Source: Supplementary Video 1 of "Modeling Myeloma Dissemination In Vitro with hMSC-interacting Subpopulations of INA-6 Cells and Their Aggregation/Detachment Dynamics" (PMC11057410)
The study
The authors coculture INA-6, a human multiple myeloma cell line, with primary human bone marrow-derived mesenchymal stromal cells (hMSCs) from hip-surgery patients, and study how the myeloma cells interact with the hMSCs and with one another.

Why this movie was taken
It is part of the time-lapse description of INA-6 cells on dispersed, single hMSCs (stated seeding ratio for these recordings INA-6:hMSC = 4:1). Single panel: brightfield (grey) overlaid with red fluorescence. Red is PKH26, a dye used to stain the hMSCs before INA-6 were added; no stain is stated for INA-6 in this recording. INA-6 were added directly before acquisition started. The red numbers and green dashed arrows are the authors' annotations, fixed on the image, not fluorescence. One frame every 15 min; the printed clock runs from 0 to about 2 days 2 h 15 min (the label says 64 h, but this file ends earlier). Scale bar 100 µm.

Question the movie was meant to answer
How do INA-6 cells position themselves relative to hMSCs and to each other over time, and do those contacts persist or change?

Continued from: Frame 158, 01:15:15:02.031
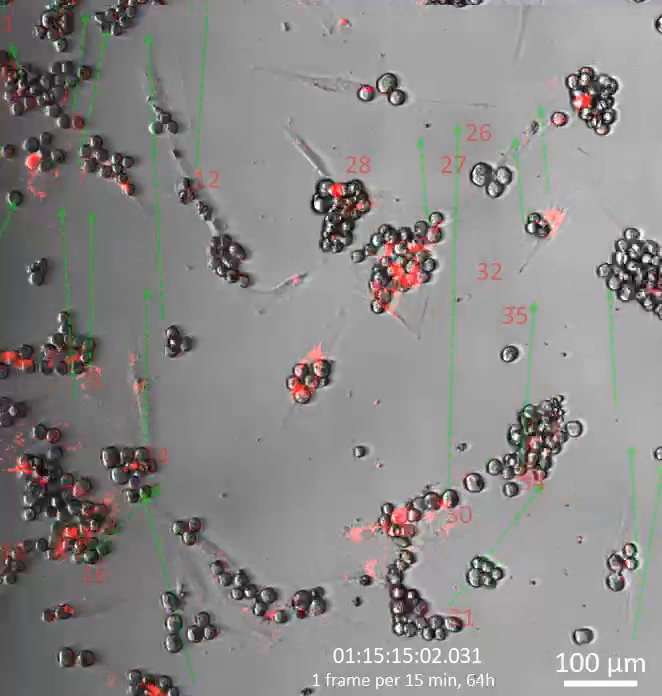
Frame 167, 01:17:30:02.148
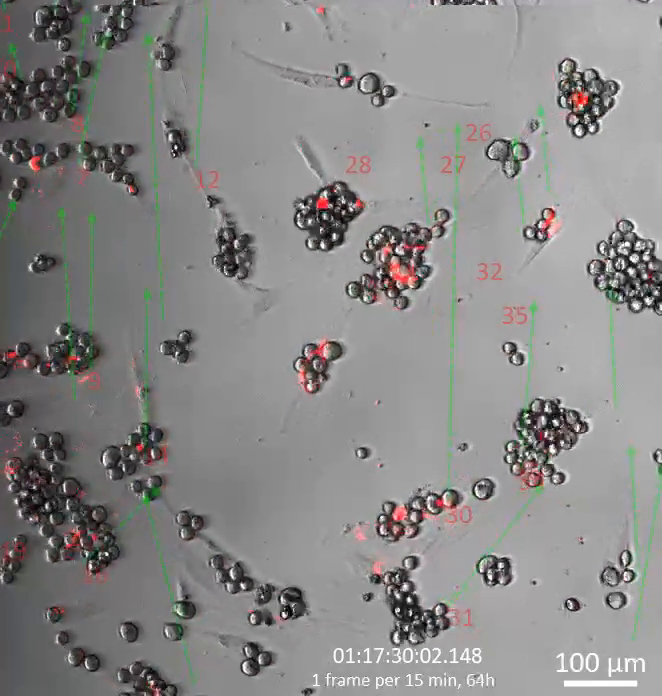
INA-6 bridges are giving way while the aggregates on either side compact. The lower arc is clear of the stromal group by 39:30. The right-hand column draws its lower cells into a broad mass, and by 40:15 the string's large cell stands apart on both sides, its centre about 45–50 µm from its nearest neighbours. Cells in a compact mass have more neighbours than cells in single file, so homotypic adhesion probably pulled the thin links apart; the bridge was temporary.

Growth continues without stroma: a lone INA-6 cell on bare substrate becomes two smaller touching cells by 40:00 with no arrival visible, so division is likely.

Along the faint, long hMSC, a small INA-6 group moves about 90 µm and another about 60 µm in the same direction, while the cluster at its other end barely shifts. This supports transport along a process, by sliding or local stromal movement. The two central masses remain separate, the outer one rounding up.

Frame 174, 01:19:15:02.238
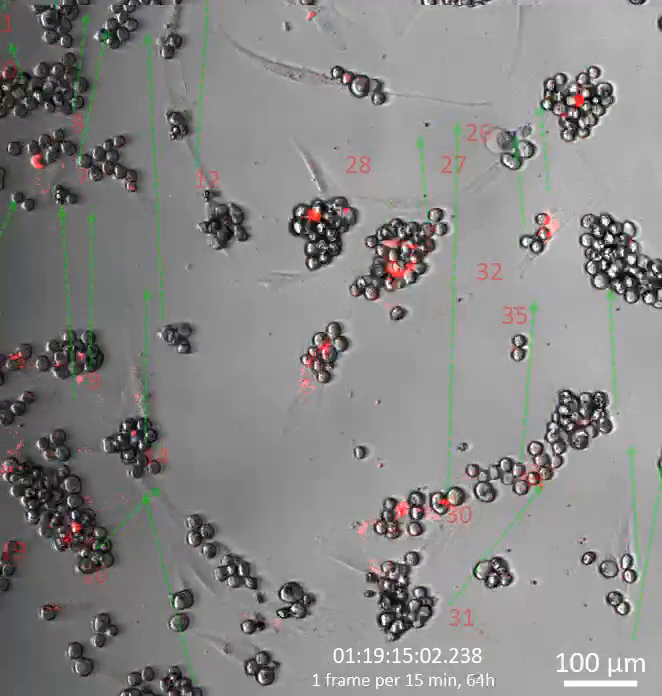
The INA-6 bridge that gave way is partly re-forming, so these links are repeatedly broken and remade. The right-hand mass stretches again: cells at its lower end protrude by 41:45–42:00, reach the string's large cell by about 42:15 and bunch against it, while its dense body shifts about 50 µm the other way by 43:15. The large cell hardly moves, so opposed INA-6 motility or pulling by an unseen hMSC process fits better than drift. A narrow gap still separates that cell from the stromal group.

Elsewhere, homotypic adhesion probably draws neighbours together: the large INA-6 cells beside a PKH26-positive hMSC on the left close into one compact cluster. The cluster at the end of the faint, long hMSC, which had barely shifted, moves about 40 µm along it and rounds up.

At the central hMSC, one INA-6 cell moves clear of the group's edge by about 43:00, but a thin PKH26-positive strand still runs toward it, so it has probably lost its tumour-cell contacts while staying tethered to stroma. The outer mass elongates but stays separate.

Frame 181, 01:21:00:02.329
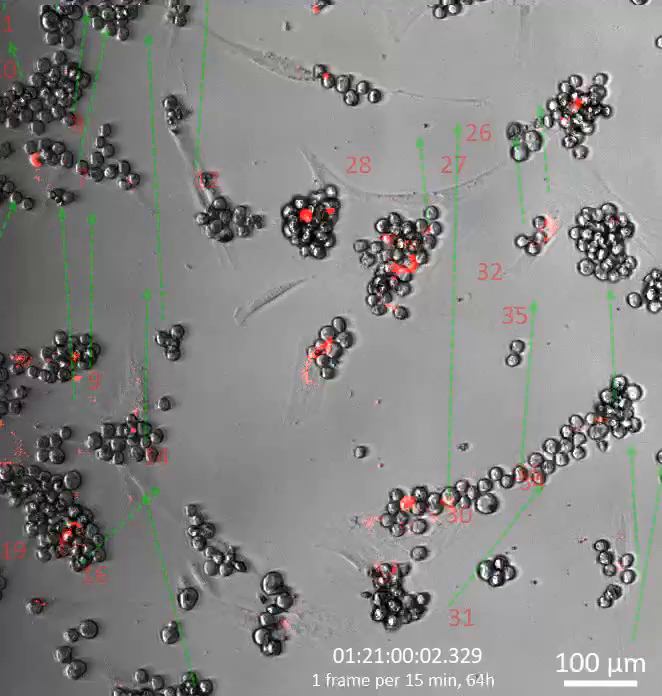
INA-6 links are being restored into a continuous bridge, while neighbouring masses divide and compact. The right-hand column stretches further: its dense body shifts about another 50 µm, mostly by 44:00, and its trailing cells thin to near single file. The string reaches the stromal group's row by about 43:45 and holds, so these homotypic bonds tolerate stretching. Opposed INA-6 motility or an unseen hMSC process could pull it.

Near the right edge, a large aggregate parts into a rounded mass and a small group, apparently by 44:30. The outer central mass draws in its tail and rounds up, as homotypic adhesion would favour.

The central hMSC's group extends toward the cell that had moved clear of it. That cell hardly moves, and the PKH26-positive strand between them thickens and shortens, so stroma probably tethers it and draws the group along. Near the lower edge, small INA-6 groups beside an hMSC join into one column by 44:30, while on the upper thin hMSC a large INA-6 cell gives way to smaller ones, consistent with division.

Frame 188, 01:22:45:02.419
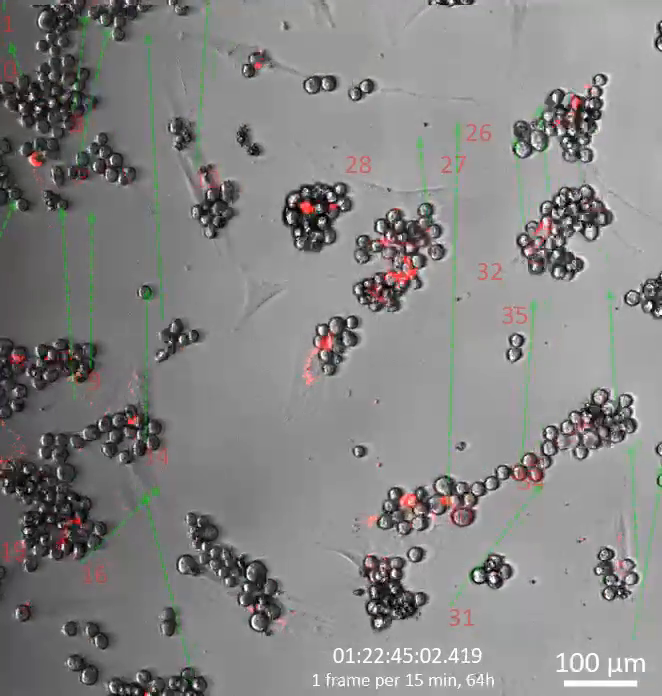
Stroma and homotypic adhesion are now acting in opposite directions, assembling one large aggregate and breaking up a smaller row. Near the right edge, the rounded mass shifts about 30 µm toward a PKH26-positive hMSC that hardly moves, closing most of the gap by 46:30. By 46:45 it has opened into a crescent touching the INA-6 cells already there. Pulling by an unseen hMSC process could draw it in, with new adhesions then spreading it; collective INA-6 motility is an alternative.

The upper thin hMSC does the reverse: its bright body moves roughly 90 µm, fastest between 45:30 and 46:00, carrying one or two INA-6 cells and leaving two pairs strung along its trailing process. Stromal migration thus probably outpulled the tumour-cell links in that row, while the pairs' stromal contact seems to hold.

The long bridge persists, largely single-file; the reddish rim on its large cell coincides with a printed number, so it is not evidence of dye uptake. Near the lower left, two groups join into one column.

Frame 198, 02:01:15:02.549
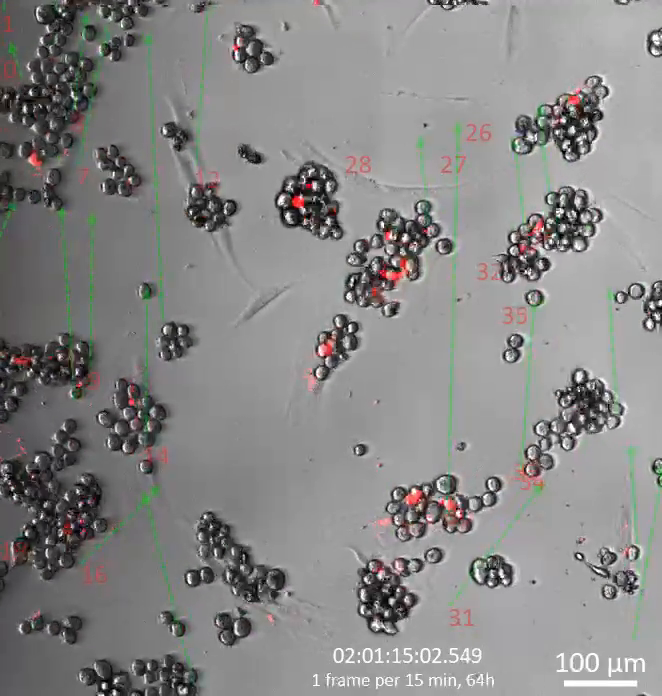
Stroma is now gathering cells from its trailing end, while single-file INA-6 links fail again. On the upper thin hMSC, both trailing pairs travel roughly 100–130 µm toward the bright body, mostly between 47:30 and 48:30, and join it as one compact cluster. Retraction of the trailing process, with the pairs still attached, would explain this best.

The long bridge opens by 47:45 as the right-hand column compacts away. A lone INA-6 cell, probably released from it, lies just beside the break, then moves about 100 µm in 30 min past a stationary pair before slowing near the large right-hand aggregate. Drift or an unseen hMSC process fits that speed better than steady crawling. On the left, another INA-6 chain parts and its stromal end rounds up.

Beside the lower-right hMSC, INA-6 cells give way to irregular, elongated and granular bodies, consistent with death, although stretching by stroma could explain the elongated ones.

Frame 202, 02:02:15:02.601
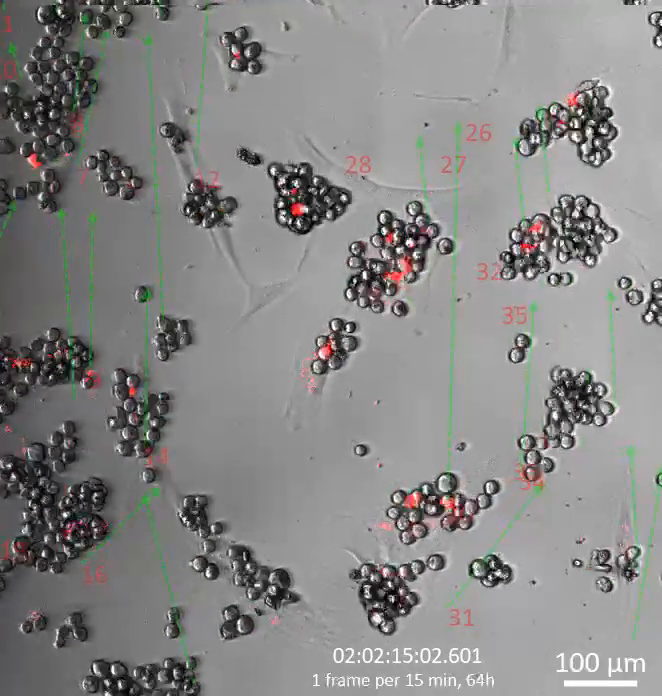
Division and homotypic contact are now feeding each other. The lone INA-6 cell that had slowed below the large right-hand aggregate gives way to two smaller, touching cells by 49:30–49:45, with no arrival visible. Still together, they move about 35 µm to the aggregate's edge by 50:00 and lie just against or beside it at 50:15. A neighbouring pair barely shifts, so uniform drift is unlikely; motility or an unseen hMSC process could carry them. Daughters can thus move as a unit, although this contact is not yet secure.

Stroma is also re-spreading. The spindle hMSC left of centre flattens into a branched shape, with a faint process toward the PKH26-positive cluster, and the small upper group's hMSC shows thin processes as its INA-6 cells loosen.

Homotypic links fail elsewhere: the lower-left column parts by 50:00, its upper group drawing in. Beside the lower-right hMSC, the most elongated body is no longer recognisable and irregular bodies remain, leaving death or stretching unresolved.

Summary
Isolated hMSCs act as mobile anchors, while INA-6 cells build and remodel aggregates through adhesion to stroma and to one another. At 0 h, INA-6 cells were mostly singles, pairs or loose groups. By 6:30, rows held on several hMSCs, and by 13:00–18:45 arriving cells and neighbouring groups had joined them; a four-cell group was captured whole at 22:15–22:30. Probable divisions added touching daughters on stroma (7:30, 22:00) and on bare substrate (14:45, 40:00). One hMSC also rounded up and re-spread as two bodies at 6:30–7:15, probably by mitosis. Stroma-held INA-6 cells could still fragment (2:45, 19:30–21:30).

From about 25:15, aggregates alternately stretched, split and compacted. One left two INA-6 cells on a spindle hMSC at 25:45–27:00. A bridge linking a column to a stromal group almost closed at 38:30, showed clear gaps by 39:00 and was wide open by 40:15; it re-formed by 43:45 and opened again by 47:45. Stromal movement carried attached cells, most clearly at 47:30–48:30. By 50:15, most INA-6 cells lay in aggregates, many containing a PKH26-positive body, although small groups and suspected dead cells also remained. Homotypic adhesion, stromal traction, drift and INA-6 motility could all contribute; the movie does not measure them separately.

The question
The movie answers this partly. Positioning is clear: INA-6 cells progress from scattered (0 h) to stroma-associated groups (18:45) and large aggregates (37:45, 50:15), with some homotypic groups away from visible hMSCs. Persistence is mixed. The central hMSC kept and enlarged its group, and the hMSC below it kept INA-6 cells at one pole throughout, though some there died. Links between tumour cells often changed: compare the right-hand column and stromal group at 38:30, 41:30, 44:00 and 50:15. Brightfield overlap cannot prove adhesion, thin hMSC processes are hard to see, and identities blur in crowds and over 15 min gaps, so contact lifetimes and the relative strengths of the two contact types remain unresolved. PKH26-channel hazes at 14:45 and, 24 h later, at 38:45 cover bare substrate, so they are background and not dye passing to INA-6 cells.

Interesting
1. Withdrawing hMSC processes may gather tumour cells. At 47:30–48:30, two trailing pairs travelled about 100–130 µm to one hMSC body and compacted there. I am fairly confident of the transport, less of the mechanism. Membrane-labelled hMSCs imaged every minute, with and without a stromal-specific block of myosin contraction, would test it.

2. Aggregates may part between tumour cells and leave a stroma-bound remnant, as at 25:45–27:00, when the two cells left behind were probably daughters of an INA-6 cell already held at that pole. This suggests that heterotypic bonds can be stronger. Confidence is moderate, because pulling geometry also matters and some stromal contacts were lost. Single-cell force measurements and adhesion-blocking antibodies could compare the bonds.

3. Probable daughters can stay together without visible stroma: the pair arising by 40:00 still touches at 50:15, while another pair moved together to an aggregate's edge at 50:00. Clonal aggregation is therefore possible; confidence in division is moderate to good, but low in its overall share of growth. Nuclear labelling and multicolour lineage mixtures would separate division from arrival.

